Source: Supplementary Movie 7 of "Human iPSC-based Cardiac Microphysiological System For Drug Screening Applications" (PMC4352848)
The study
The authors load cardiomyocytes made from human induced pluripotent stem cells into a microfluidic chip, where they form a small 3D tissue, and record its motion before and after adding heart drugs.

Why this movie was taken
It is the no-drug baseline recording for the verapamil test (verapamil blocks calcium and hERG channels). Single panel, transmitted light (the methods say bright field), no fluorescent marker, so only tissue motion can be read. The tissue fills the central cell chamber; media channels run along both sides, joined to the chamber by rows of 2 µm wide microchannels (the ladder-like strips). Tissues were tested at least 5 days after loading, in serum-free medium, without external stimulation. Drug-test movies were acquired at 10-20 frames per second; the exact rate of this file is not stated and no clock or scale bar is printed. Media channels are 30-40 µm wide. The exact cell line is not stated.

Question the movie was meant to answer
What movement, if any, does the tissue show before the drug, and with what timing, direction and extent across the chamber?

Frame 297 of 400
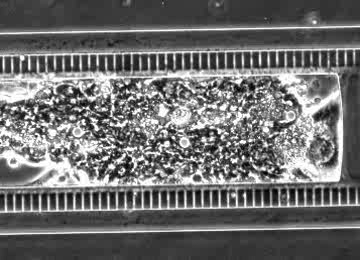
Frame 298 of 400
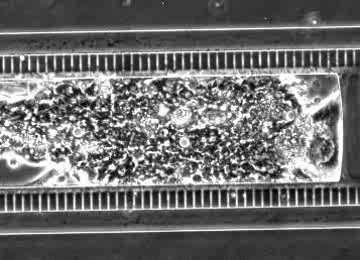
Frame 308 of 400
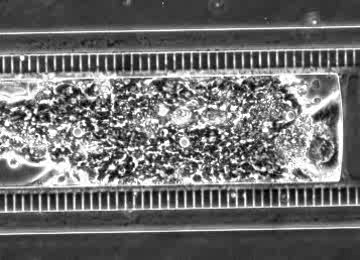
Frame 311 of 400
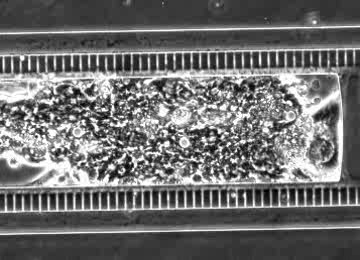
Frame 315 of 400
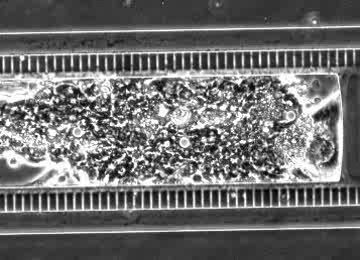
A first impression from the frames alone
Local reorganisation at the wall overlaps in time with the irregular rhythm. Seen: in the kymograph the near-wall cells give clear beat steps until about frame 240, the pattern then drifts and its steps fade, and from about 320 a new bright band lies there that again moves with each beat. The uneven intervals occupy nearly the same window, about 238-322. Established: stretch, loss of adhesion, calcium leak or injury in a few cells can alter the excitability of coupled neighbours. Inference: a mechanical or injury event at the wall could have perturbed the pacemaker, or altered contraction timing could have aided the slip. One co-occurrence cannot separate cause, consequence and coincidence, and the drift itself began earlier than the arrhythmia.

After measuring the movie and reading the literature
Wall shift starts with irregular beats, outlasts them
In one drug-free chip of human heart cells, a roughly cell-sized patch at the side wall began changing faster at about the time the beat became irregular for seven beats, but it kept changing just as fast after the beat recovered, so no link between the two is shown.

What cannot be tested comes first: one movie with one irregular run and one clear wall event cannot show cause. No voltage, calcium or induced detachment is available.

The tissue has no drug and no pacing, yet its rhythm breaks briefly. Intervals stay between 8.8 and 10.2 frames until 238, then run 10.5, 13.4, 13.1, 9.0, 14.0, 9.9 and 13.8, then recover. All 4 long intervals of 39 lie here. No frames are repeated and the added time is quiet rest.

The wall event is small: one patch about 10 pixels wide, roughly one cell (inferred), at x 228, y 86. The kymograph line crossed it; neighbouring lines are nearly static. A bright rim appears where it had been dark. It moves with the beat in all 39 beats. The fading steps are an edge drifting over the sampled line.

Its acceleration begins at frame 246 (240-252), 241 in contracted frames, so the start matches the irregular run. The end does not: 0.54 per 100 frames (0.45-0.63) during the run and 0.55 (0.51-0.61) after recovery. It changes no faster in long intervals than in short ones. Slow change was under way before.

If the patch slipped because beating changed, it should slow on recovery; it does not. If it disturbed the pacemaker, contraction might spread differently; 78 of 78 blocks follow every beat and the broad delay pattern holds, within the frame rate. The correlation of speed and irregularity, 0.67, is equalled in 21% of shifted series.

The other movies are mixed. No run of pauses linked to a wall burst appears in 4 of 4. Three of 7 scored patches change fast with rhythm unchanged or steadier, including one in the same tissue with verapamil, but that one is at the field edge. Three others are somewhat less regular while changing faster; none beats its null.

One result goes against coincidence: 3 of 6 bending sites in this movie hinge at 250-256. They bend in different senses and one depends on patch placement, yet a shared disturbance stays possible, about 15%.

The paper reports neither the irregular baseline nor the wall change. Pauses and mechanical feedback on rhythm are known in cultured cardiomyocytes.

Verdict: matching onset, mismatched end, no repeat. Unrelated processes remain likeliest, about 68%. The solid fact is that this baseline recording contains a run of pauses.

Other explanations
A. Wall event disturbed the pacemaker by stretch or injury (about 8%). For: onset timing. Against: rhythm recovers while the wall change continues; delay map keeps its pattern; S1 keeps its beat amplitude. Not excluded: a short electrical effect, then adaptation.
B. Altered beating aided the slip (about 7%). For: longer rests; block amplitudes mostly 1.1-1.25 times regular (range 1.08-1.56), though raw interior beat change rises little (about 22.6 to 23). Against: rate stays at 0.55 after recovery and is no different in long intervals. Not excluded: one-way release that then creeps.
C. Common cause, such as a small flow, temperature or media change (about 15%). For: 3 of 6 bending sites hinge at 250-256. Against: they bend in different senses, one depends on patch placement, and chip position and contrast show no step. Temperature and flow unmeasured.
D. Recording artefact of the rhythm (about 2%). Against: no duplicates, constant contraction width.
E. Measuring artefact of the acceleration. Constant-speed synthetic blobs give flat speed at 3 and 6 px and 13.8 to 19.1 at 9 px, against about 4 to 18 at S1. Not the main cause.

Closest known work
Nearest: PMC9541716 (opened, passages): murine cardiomyocyte cultures on stretchable arrays; spontaneous intervals fluctuate with occasional longer pauses, origin switches, active force affects complexity and response to stretch. Same: unprovoked pauses, mechanics feeding back on rhythm. Differs: murine monolayer, electrical readout, whole-sheet stretch.
PMC4452796 (opened, passages): rat monolayers on PDMS, less stable, occasional pauses between bursts. Differs: species, 2D, no local movement.
PMC6403385 (opened, passages): baseline interval scaling in hiPSC-CM aggregates. Differs: no mechanics.
PMC6773847 (opened, passages): beat rate variability is general in hESC/hiPSC-CM. Differs: electrodes.
PMC8178324, PMC5684290: search abstracts only.
Left as new: only that a published no-drug baseline contains a seven-interval irregular run, with a wall patch that speeds up at its start. No paper linking the two was found in 8 searches.

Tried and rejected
Optical flow of rest frames: no tissue-wide slip, but it does not resolve the texture change at S1.
Using a second patch (105,86) as independent support: hinge 243 [227-255] in one setting, 187 and 133 in others; dropped.
Patch scan: 32 of 127 changing patches bend strongly, at frames 70-313; 10 of 32 hinge at 234-262, but they overlap and form 6 sites.
Activation-origin change: no clear one; sub-frame shifts cannot be judged at this frame rate.
Movie 8 registers to the main movie (shift -13,-2, score 0.78), so the same tissue; the S1 site is quiet there, peak speed 5.6.
The s8 burst patch is at the left edge of the field, where tissue is loose, and s8 has 19 intervals only, so it is a weak control.

